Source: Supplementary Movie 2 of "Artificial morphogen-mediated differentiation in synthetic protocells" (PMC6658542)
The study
The authors use sound waves to form regular arrays of initially identical, membrane-free coacervate micro-droplets, used as simple protocell models, and test how they respond to added chemicals ("artificial morphogens"), either mixed in evenly or supplied as gradients. No living cells are involved.

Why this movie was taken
It is one of a series in which the additive is mixed in evenly, at different concentrations. The droplets are made of the polycation PDDA and ATP and stick to a PEGylated glass base; the sound field is off. The additive is POM (sodium phosphotungstate, a polyanionic cluster), injected with vigorous stirring (500 µL, 1 mM) to a final 0.5 mM, so that all droplets meet the same concentration. Single-panel, greyscale optical microscopy with no fluorescent marker; about 5 × 5 droplets are in view. The paper gives a mean starting diameter of about 68 µm and centre-to-centre spacing of 110 µm for these arrays. The frames shown have no clock or scale bar; frame interval and playback speed are not known here.

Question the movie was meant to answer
Does the appearance of the droplets change after exposure to this POM concentration, and if so how, when, and how uniformly across the array?

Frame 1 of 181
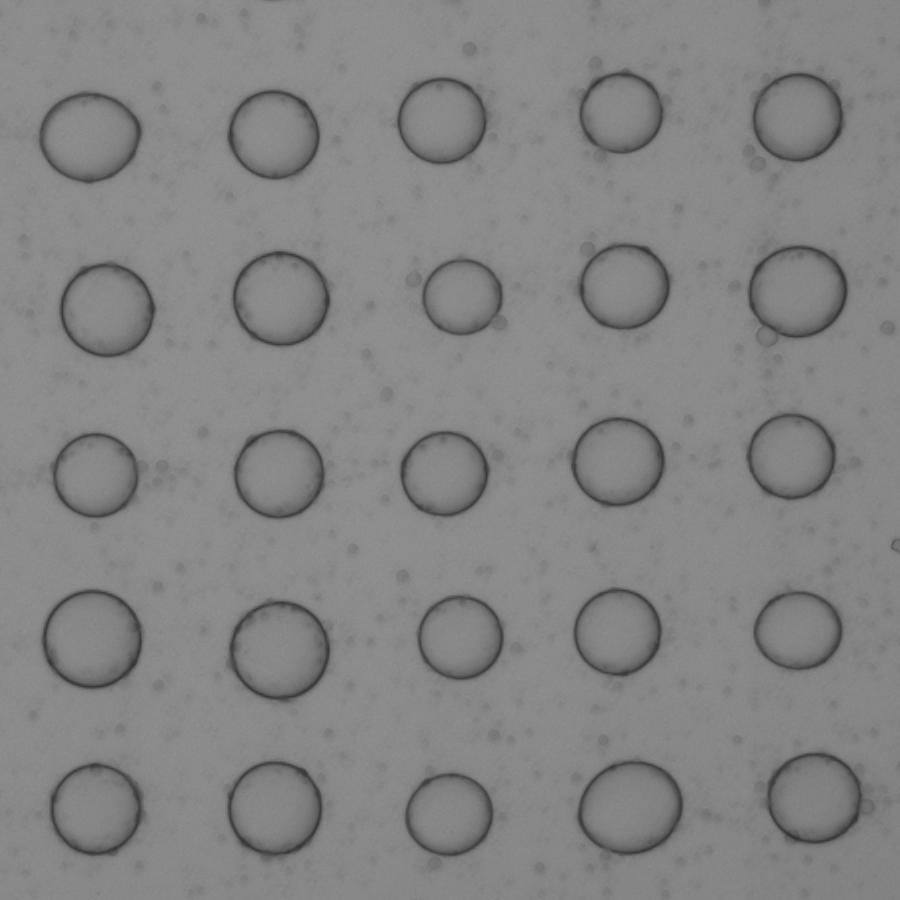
Each droplet is a membrane-free protocell: a liquid phase in which the polycation PDDA and the polyanionic nucleotide ATP hold each other through many weak, exchangeable charge pairs. With no lipid wall, the only boundary is the interface between this polymer-rich liquid and the dilute water around it, so small ions can pass freely. Interfacial tension rounds the droplets, while adhesion to the PEGylated glass keeps them in the lattice the sound field built.

The experiment tests what happens when POM, a compact and highly charged cluster, meets PDDA. In earlier work on PDDA/ATP droplets, POM complexed PDDA at the surface into a semipermeable membrane, and the resulting osmotic imbalance drew in water to open an aqueous lumen inside a remaining PDDA/ATP shell [PMC6941959]. Whether 0.5 mM does so here is the open question.

At present the droplets look like intact, single-phase coacervate. All 25 have clear, even interiors with no vacuole or inner ring, and the thin dark rim is what a refractive-index step at a liquid edge gives, so it is no evidence for a membrane. Diameters vary modestly and a few droplets are slightly oval, probably through uneven coalescence or pinning to the glass. Much smaller droplets, probably unmerged coacervate, lie between them. No response to POM is visible yet.

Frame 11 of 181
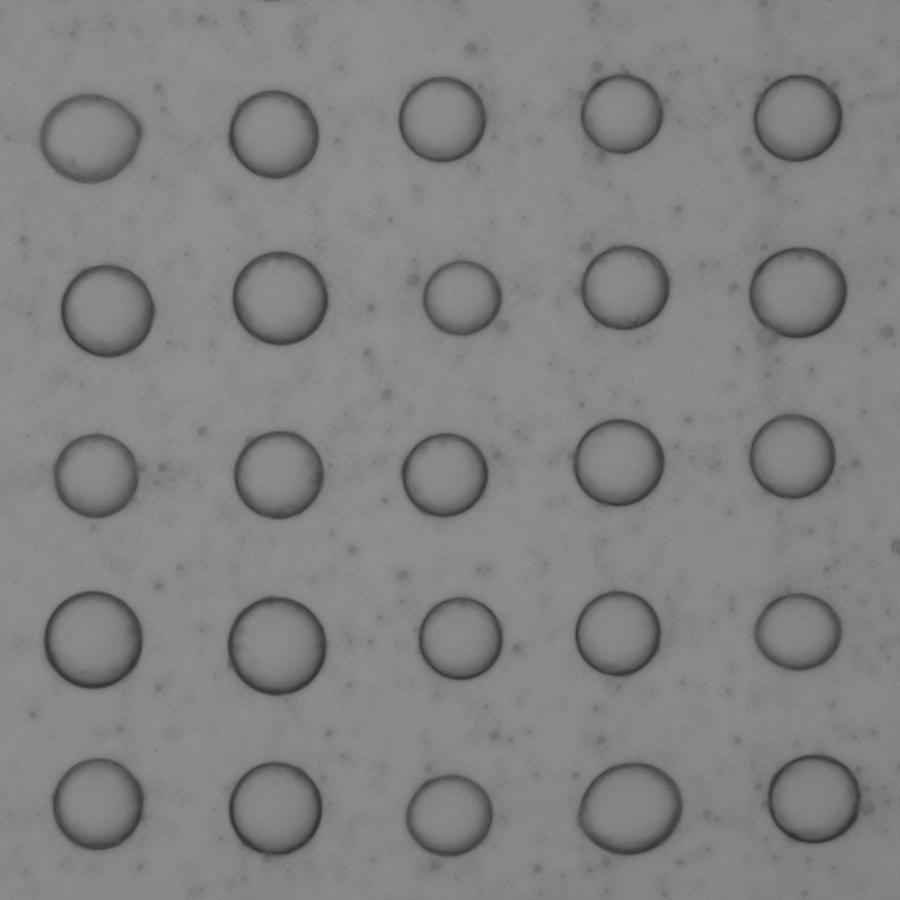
The protocells may be making first contact with POM, but they have not yet restructured. Between the lattice sites, the liquid probably began to move with the stirred injection: one droplet in the bottom row and then its neighbour in the row above slid a few percent of a diameter while most others held station. Adhesion to the PEGylated glass therefore resists flow without locking every droplet in place.

Around the same time the rims became darker and broader across much of the array, though unevenly, and the fine specks along many edges became hard to see. POM exchanging with ATP on PDDA at the surface could raise the refractive index there and do this. However, the small droplets between them have blurred too, so a focus shift during injection is at least as likely, and this is not evidence for a shell.

Diameters are essentially unchanged and interiors remain clear, without vacuoles, so the bulk PDDA/ATP phase shows no detectable swelling, contraction or phase separation.

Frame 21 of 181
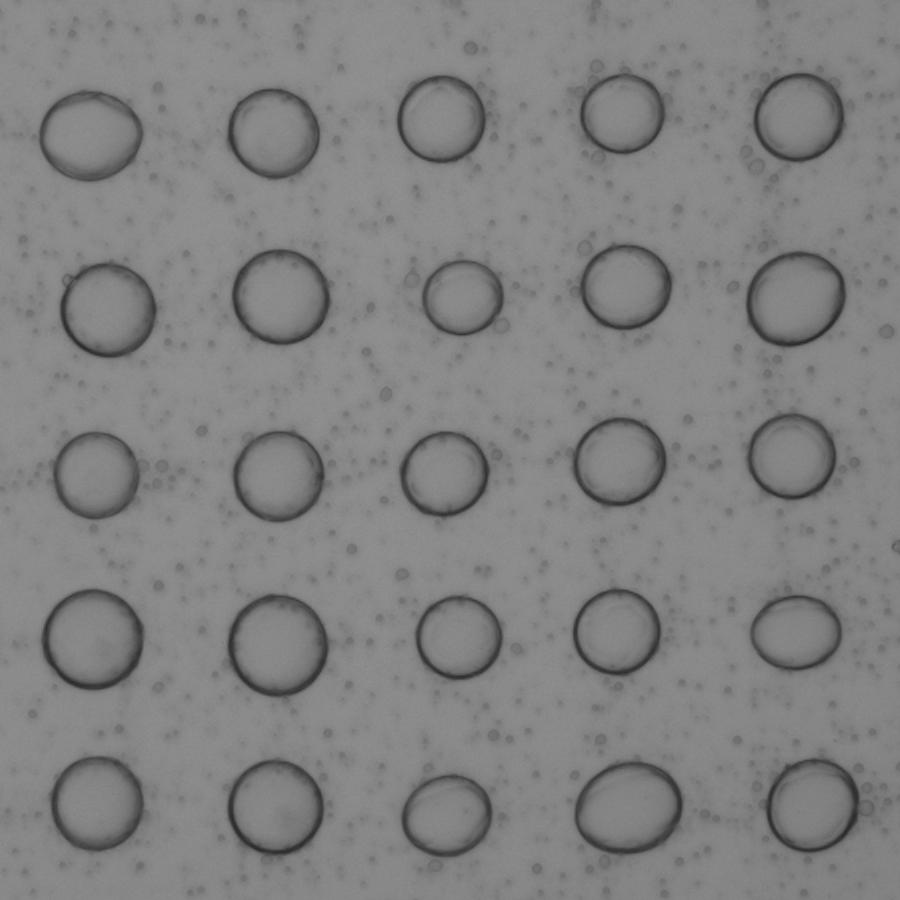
The protocells' interfaces are probably beginning to restructure, though they were still fluid early in this interval. In a single step just after frame 11, the rightmost droplets of the second and bottom rows each slid about 6% of a diameter while the others held station, so a pulse of flow probably passed along that side. The second-row droplet slid toward the small droplet touching its lower-left edge, which vanished in the same step, most simply by coalescing with it. A rigid shell would have resisted that merger.

That droplet is now more oval, but so are several others that met no partner, most clearly the rightmost of the fourth row, whose length-to-width ratio rose from about 1.13 to 1.2. Flow, contact-line pinning or a surface stiffened by POM–PDDA binding could hold these shapes against interfacial tension.

Late in the interval, faint arcs appeared just inside the rims of several droplets, especially in the top row and the bottom-right corner. POM complexing PDDA at the surface could create such an inner boundary, but focus was fluctuating, so a shell remains tentative. The blur at frame 11 was indeed mostly focus, since the small droplets have sharpened again.

Interiors are still largely clear, with no vacuoles, and mean diameter is within 1% of the start, so any response is confined near the surface and uneven across the array.

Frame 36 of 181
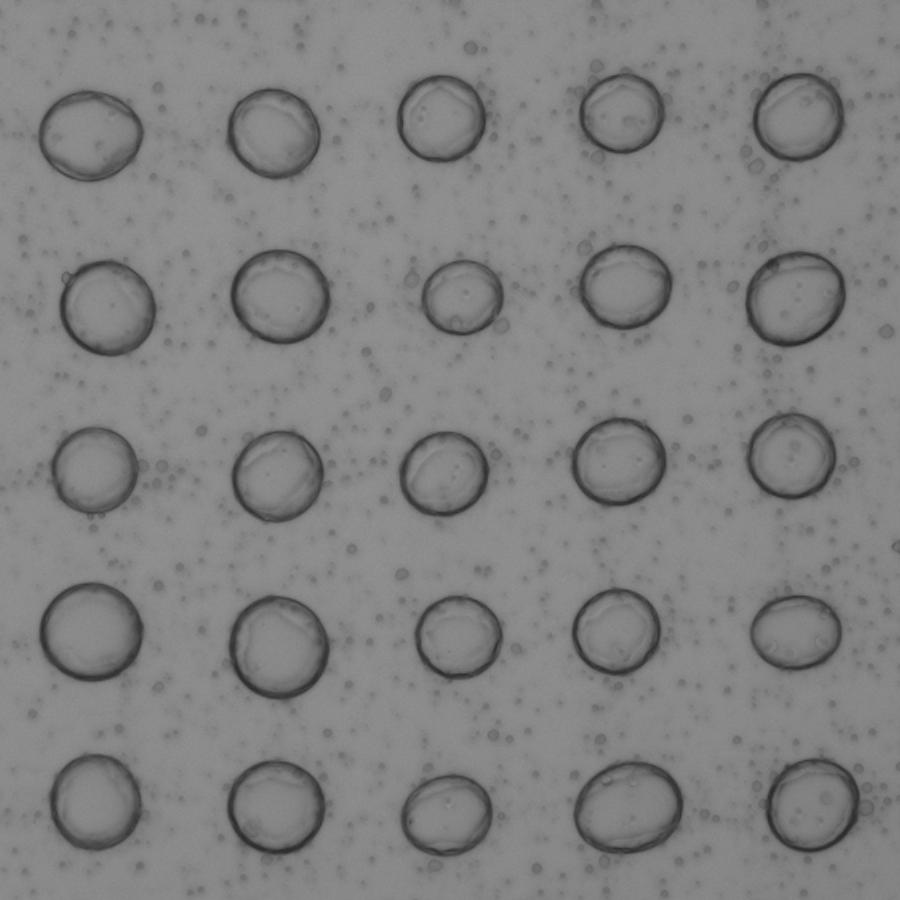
The protocells are now separating internally: most have a second interface inside the old rim, and many hold small round inclusions. The inner arcs sharpened and persisted while the satellite droplets stayed in focus, so this is a real structural change, supporting the tentative boundary at frame 21. POM is probably displacing ATP from PDDA from the surface inward, leaving a denser POM–PDDA layer. The inclusions, clearest in the top row and right-hand columns, appeared mostly after the arcs and may be watery vacuoles where the PDDA/ATP liquid is losing its cohesion. Because the arcs are irregular and off-centre, folds in a surface film remain possible.

The response is staggered despite the mixing: the lower three droplets of the left column remain nearly clear. Two of these slid slightly toward the row above, then stopped, so residual flow or weak adhesion there may be linked to the delay. Outer diameters have scarcely changed, so the material is rearranging with little net swelling so far.

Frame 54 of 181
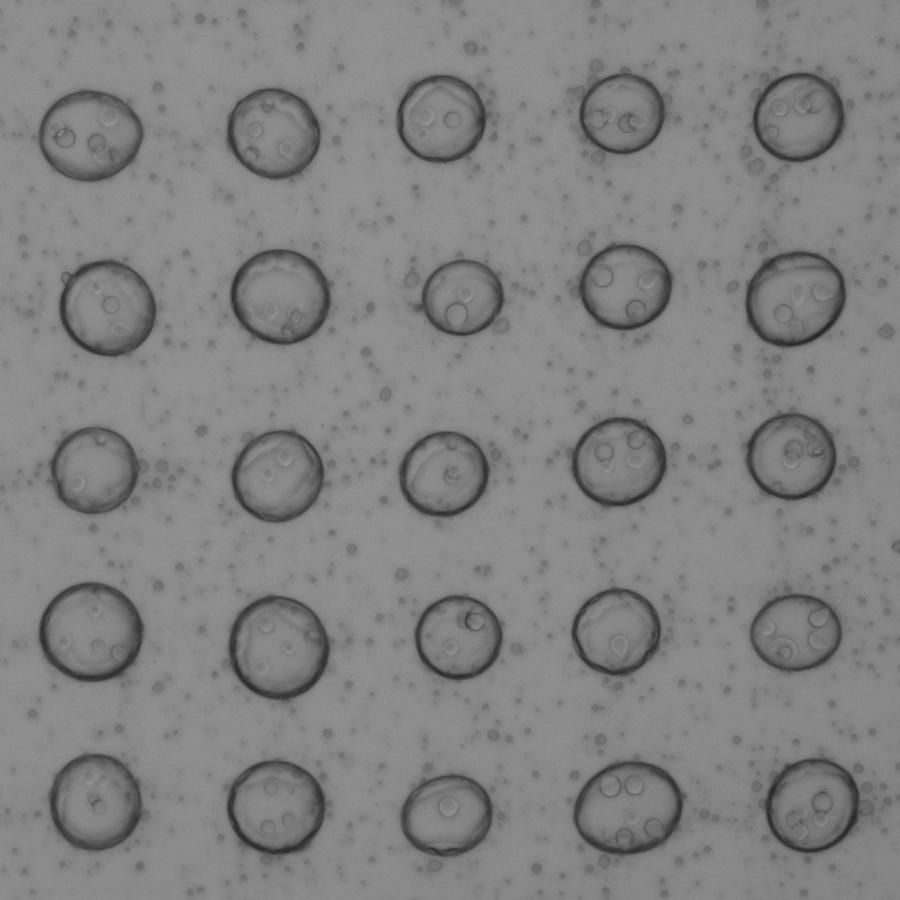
The protocells are now vacuolating across the whole array. Inclusions that were specks grew steadily into clear, sharp-edged spheres, typically one to five per droplet, so they are probably watery vacuoles, as suspected at frame 36. They mostly enlarged where they first appeared, implying scattered nucleation followed by growth in a fairly viscous matrix.

A few close neighbours have already fused, so the matrix is still liquid. Two specks in the top row's third droplet became one by frame 40, two in the rightmost droplet of the second row did so at 51, and two in the rightmost droplet of the fourth row at 50. Others, such as the pair in the fourth droplet of the bottom row, remain separate.

POM probably keeps competing for PDDA, and the freed ATP and its counterions could draw water into pockets within the coacervate. Water expelled by the condensing matrix would look the same. The steady outer diameters cannot decide this: vacuoles this small would widen a droplet by only about one percent.

The slower left-column droplets now contain vacuoles too, so the response there was delayed rather than blocked. Inner arcs and oval outlines persist and the droplets hold position, consistent with a stiffened surface, though a continuous membrane is still unproven.

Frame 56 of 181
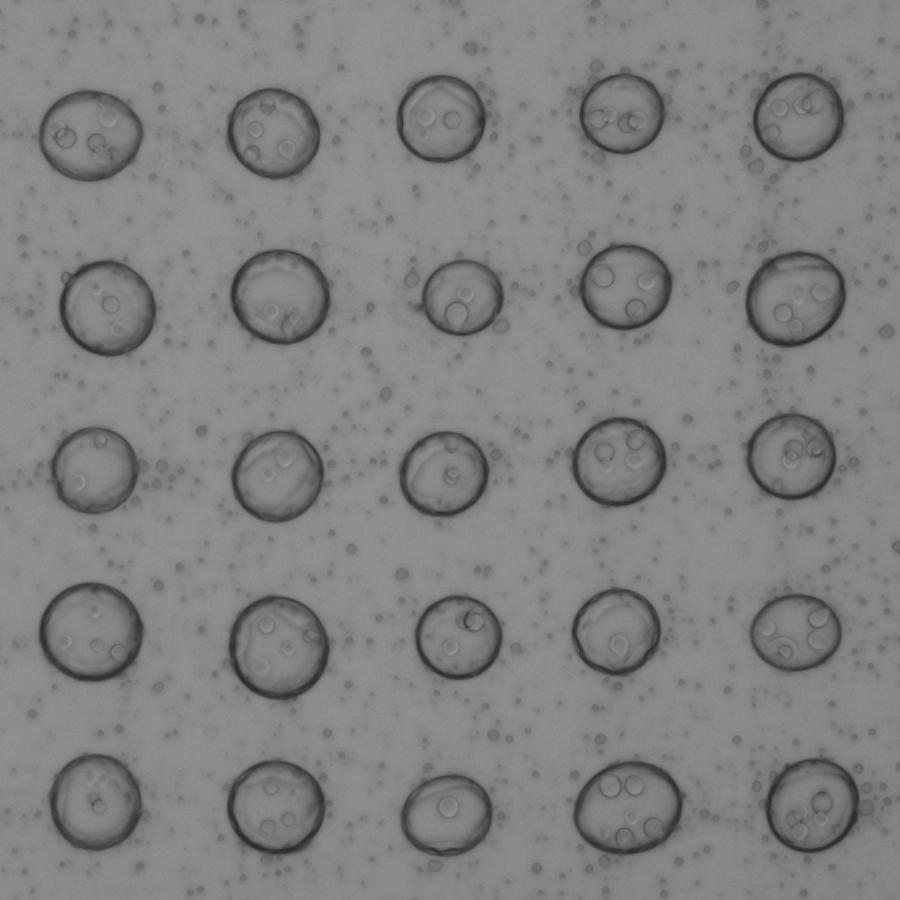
The protocells continue the same steady vacuolation, and over this short interval nearly all vacuoles keep their position with growth too small to resolve. The exception is the second droplet of the second row: a small vacuole at its lower edge and the neighbour beside it give way, in the last step, to one hooked, elongated outline. This is most simply a coalescence caught before the product has rounded up, although two vacuoles sliding over each other at different depths could look similar.

The PDDA-rich film between those vacuoles can evidently still thin and rupture within one frame, as it did in the few earlier fusions, so the interior there remains at least partly fluid. Fusion is not general, however, since the close pair in the fourth droplet of the bottom row remains separate. Outer diameters and oval outlines are unchanged, so any rearrangement is internal, with no measurable net swelling.

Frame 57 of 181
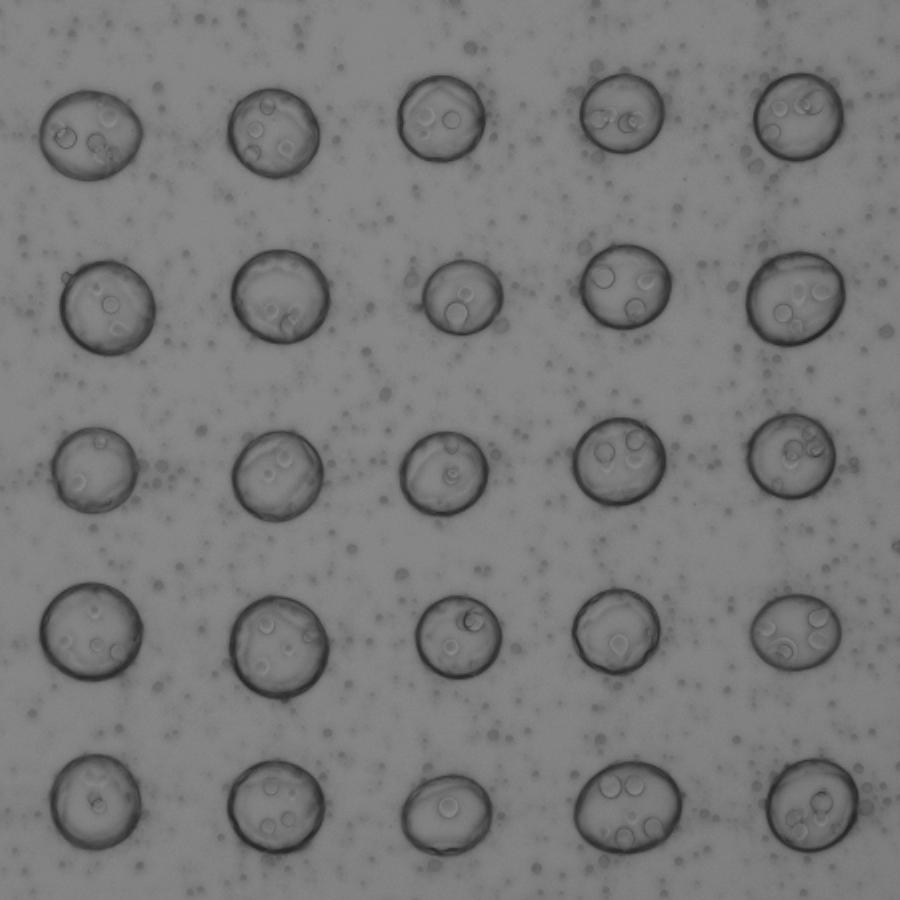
The protocells did not visibly change over this single step. Vacuoles across the array keep their size, number and position within flicker, and outer diameters and oval outlines hold. The abrupt darkening affects the surrounding water equally, so it is illumination rather than denser coacervate.

This stillness suggests that vacuole growth, probably limited by POM–ATP exchange and the movement of water through the PDDA-rich phase, is slow compared with one frame.

In the second droplet of the second row, the hooked outline that replaced two vacuoles at frame 56 is unchanged. Two vacuoles merely flickering or overlapping would be expected to separate again, so its persistence supports coalescence, with a viscous matrix or pinning near the rim delaying the rounding. Close neighbours elsewhere, including the pair in the fourth droplet of the bottom row, are still separate, so fusion has not spread.

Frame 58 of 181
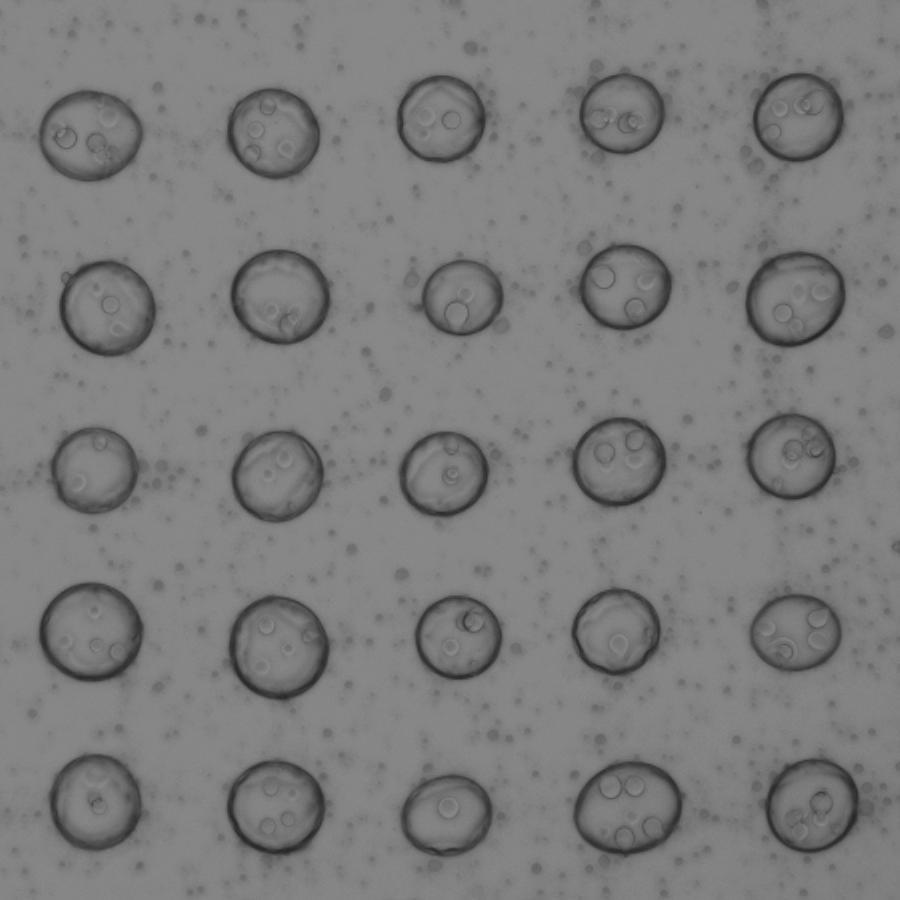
The protocells again show no fusion over this single step. Vacuoles throughout the array keep their number and position, including the large one in the third droplet of the second row, and outer diameters and oval outlines hold. Any further POM–ATP exchange or water movement is therefore too slow to see at this interval.

In the second droplet of the second row, the hooked outline near the lower edge has kept its form since frame 56 and the two original vacuoles have not reappeared. Coalescence therefore remains the best reading, and the missing rounding points to slow relaxation in a viscous PDDA-rich matrix or pinning at the rim.

A small mark near the lower edge of the droplet directly below has become clearer over the last two steps. It is most simply a late vacuole emerging close to the rim, which would mean that nucleation has not finished.

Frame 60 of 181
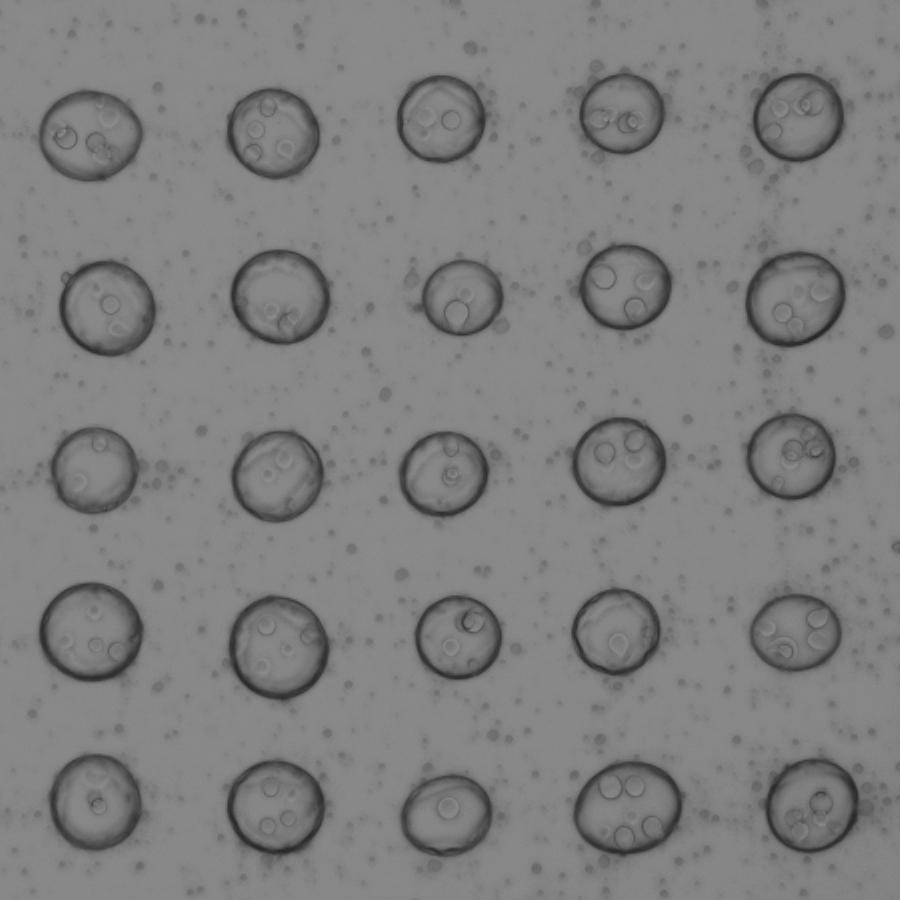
The protocells keep vacuolating. Growth over these two frames is only just resolvable, but the lone vacuole in the bottom row's third droplet is about a tenth wider than at frame 56, so POM-driven separation of the watery phase is continuing without a pause. Outer diameters and oval outlines hold.

New small vacuoles are also emerging beside the rim in a few droplets, including the second droplet of the second row, the one directly below it and the third droplet of the fourth row. Nucleation is therefore still under way, now close to the surface.

In the rightmost droplet of the second row, the inner of two side-by-side vacuoles has lost contrast, but it is still a separate faint ring and its neighbour has not grown. It probably lies at another depth, so this is no evidence for fusion.

The hooked fusion product in the second droplet of that row persists, and the close pair in the fourth droplet of the bottom row remains separate. Fusion is therefore local and sporadic, not an array-wide response.

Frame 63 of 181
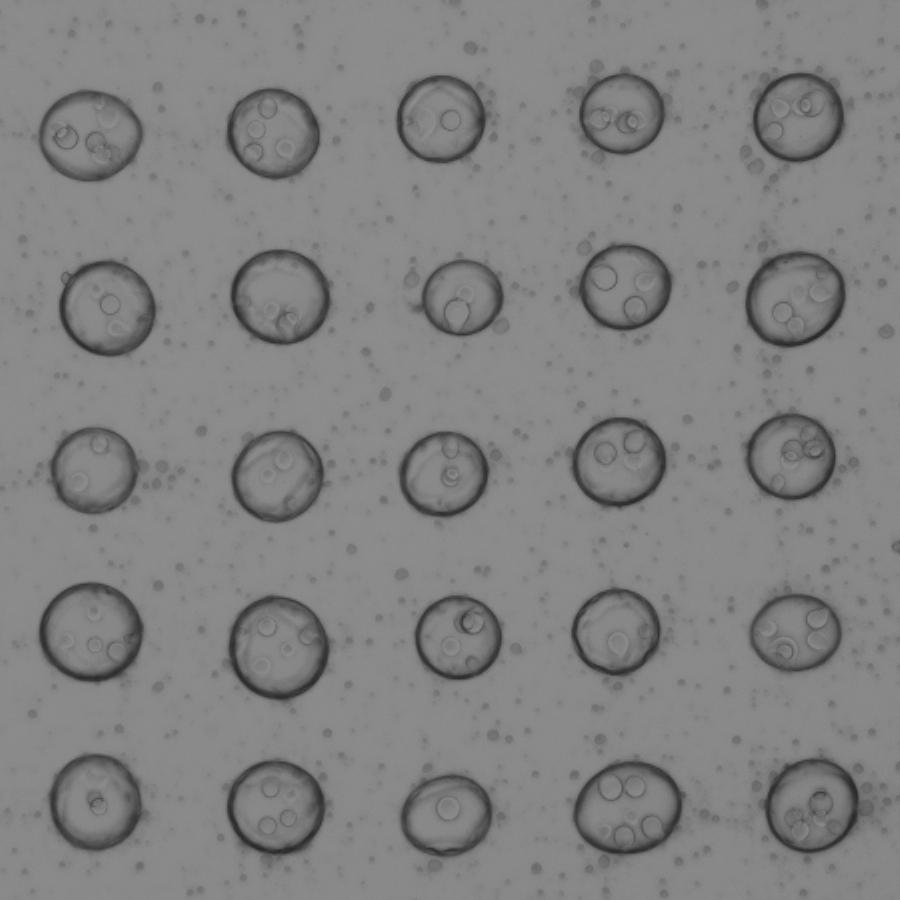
The protocells continue to vacuolate, and one small pair fuses. In the top row's third droplet, the left-hand vacuole and the speck below it become a single keyhole shape in the first step, then a broader, rounder and paler vacuole by the last. The PDDA-rich film between them ruptured within one frame, and interfacial tension reshaped the product over the next two, so the interior there is still fluid.

Small vacuoles keep appearing beside the rim, now clear in the rightmost and leftmost droplets of the second row as well. Late nucleation near the surface would fit a place where POM arrives first and binds PDDA most densely, although the movie does not show composition. Outer diameters hold, so there is still no measurable net swelling or contraction.

In the rightmost droplet of the second row, the inner vacuole that faded at frame 60 remains a separate faint ring, so it has not fused.

Some vacuoles keep a teardrop outline, notably in the third droplet of the second row and the fourth of the fourth row. Local pinning or viscous matrix could stop interfacial tension rounding them, although refraction through the curved droplet could also draw out such a tail.

